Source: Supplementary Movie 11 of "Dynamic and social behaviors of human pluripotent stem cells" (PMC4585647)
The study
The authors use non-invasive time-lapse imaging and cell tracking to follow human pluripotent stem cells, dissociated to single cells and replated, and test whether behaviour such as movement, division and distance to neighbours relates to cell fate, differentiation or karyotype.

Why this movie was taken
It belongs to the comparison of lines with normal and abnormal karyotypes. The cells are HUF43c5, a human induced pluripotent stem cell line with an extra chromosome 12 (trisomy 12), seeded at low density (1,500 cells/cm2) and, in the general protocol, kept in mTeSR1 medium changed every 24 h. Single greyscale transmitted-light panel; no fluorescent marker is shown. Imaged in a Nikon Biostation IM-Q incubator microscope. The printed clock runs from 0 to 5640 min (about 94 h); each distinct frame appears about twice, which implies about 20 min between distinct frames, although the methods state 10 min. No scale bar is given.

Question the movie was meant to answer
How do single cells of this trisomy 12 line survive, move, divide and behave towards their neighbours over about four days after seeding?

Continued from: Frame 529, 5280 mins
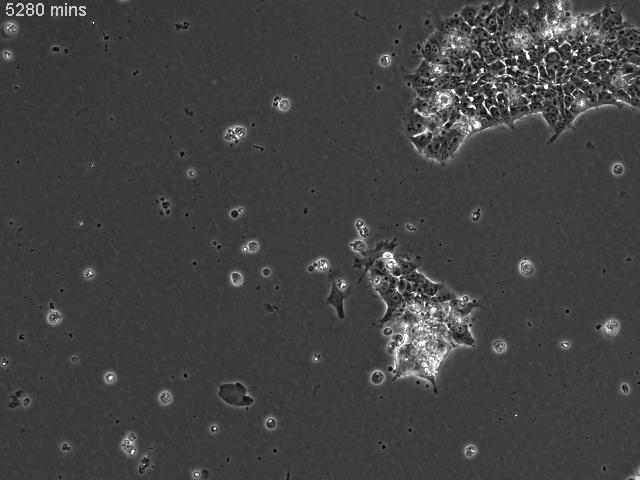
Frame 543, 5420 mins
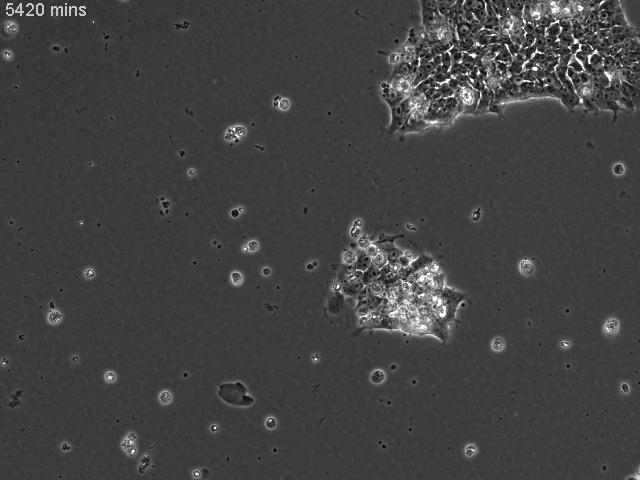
The central colony takes back its stray flat cell, so the separation I noted at 5280 minutes was temporary and its cells can still re-adhere. A colony process reaches toward that cell by 5330, meets it by about 5350–5370, and by 5400 the cell has widened against the margin. By 5420 it lies flat along the colony's edge, probably held by new cadherin junctions, though whether these have matured cannot be seen.

Meanwhile the rear keeps drawing up toward the front, leaving the dropped round body in place. The colony shortens into a broad, compact mass, then re-anchors with spiked corners and a taut lower edge, consistent with cortical contraction followed by fresh adhesion. The advancing side collects nearby granular bodies, probably as passive cargo, so not every bright sphere at its margin arose from its own cells.

The right-edge colony shifts similarly: its lower corner withdraws while its left margin advances, and part of its lower edge forms an arc between anchors. No division is clear.

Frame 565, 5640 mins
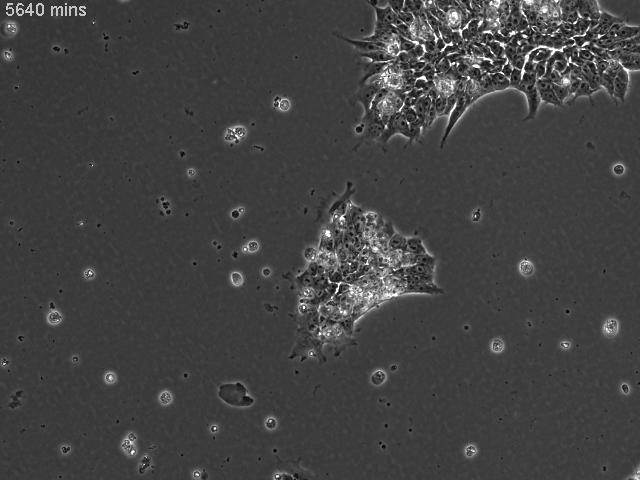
The central colony turns its compact mass back into a migrating sheet, so the contraction before 5420 minutes was again temporary. It spreads toward the lower left through 5490, and more flat cells with visible nuclei appear. A spike midway along its lower edge grips at 5530 but is gone by 5570, and the edge straightens, then bows into one long arc by 5640. Losing that anchor probably let a shared actomyosin cable shorten between the remaining corners. The lower-left tip, pointed at 5600, widens into a spiky fan, probably through actin-driven protrusion.

The right-edge colony's long, smooth margin breaks into arcs between spiked cells by 5460, and its anchors then keep shifting. The two colonies narrow the gap but do not meet; attraction is unproven.

By the end, cohesive colonies thrive while lone bodies remain inert, consistent with contact-supported survival. Any trisomy 12 advantage cannot be judged without a normal line.

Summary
Dissociated trisomy 12 iPSCs regrip the matrix, divide, join neighbours and rebuild colonies, balancing traction against probable actomyosin contraction. At 0 min the field holds many single cells, some spread and some rounded or blebbing. By 420–640 min survivors form small groups, and most loose bodies are lost in one step at 1000–1010 min, probably rinsed away.

The central group then blebs, compacts and respreads repeatedly (1040–2780 min) while migrating as a unit, which fits cadherin-supported cohesion. Its footprint grows about 4.6-fold between 1040 and 5640 min, although spreading adds to this. No neighbour is seen to merge with it after 1040 min, so division probably drives much of the growth despite few visible mitoses inside it.

A flat patch, left by a dying group after the first rinse, stays in one place to the end; the colony crawls over it twice (about 2140–2950 and 3480–4170 min). The right-edge colony enters from about 2640–2730 min, and the two remain separate at 5640 min.

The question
The movie answers partly. Survival is poor for isolated cells: many are present at 0 min, whereas cohesive colonies dominate at 5640 min. Detachment, migration out of view and fluid disturbances prevent a survival rate. Movement is clear: groups crawl while changing shape (1040–5640 min).

Division is visible. Single or loosely attached cells round and split at about 100, 130, 190, 800, 1960 and 4890 min. Fates differ: daughters that stay in or join groups respread, whereas the pairs from 800 and 1960 min probably die within about 8 and 12 h. In other work, death after the first division is common in normal human embryonic stem cells and reduced in adapted lines [PMC4110749].

Behaviour towards neighbours is mixed: cells join by 490–960 min, let go and re-adhere at 4580–4630 and 5270–5420 min, but two groups pass without merging at 1480–1760 min. The study's low-density movie of normal embryonic stem cells also shows many inert single bodies and a colony growing late. It starts with far fewer objects in view (about 20 against 80 here), so no trisomy 12 effect can be assigned.

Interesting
First, the central colony seems to grow mainly from a few founders, with most mitoses hidden by crowding and blebbing. I am fairly confident of proliferation, less so of clonality, because unseen joining while partly out of view is possible. Nuclear H2B labelling with multicolour lineage marks would test both.

Second, colonies pulse between blebbing and spreading, often within an hour or two, and their edges form arcs between spiked anchors that recoil on release (5220–5250 min). The pulsing is certain. A shared contractile edge is likely but unseen; an actin fence is known at pluripotent colony borders [PMC6802214]. Live myosin and actin reporters, laser cutting of arcs and ROCK inhibition would test it, with a normal line at matched density showing whether karyotype matters.

Third, the small flat body left when a process withdrew (2270 min) keeps reshaping for about 34 hours. It cycles between blebbing and flattening until at least 4310 min and is a lasting inert sphere by 4450 min. It could be a long-lived enucleate fragment or a small lone cell dying without contacts; the long activity makes a cell more plausible. A nuclear label and a caspase reporter would decide.

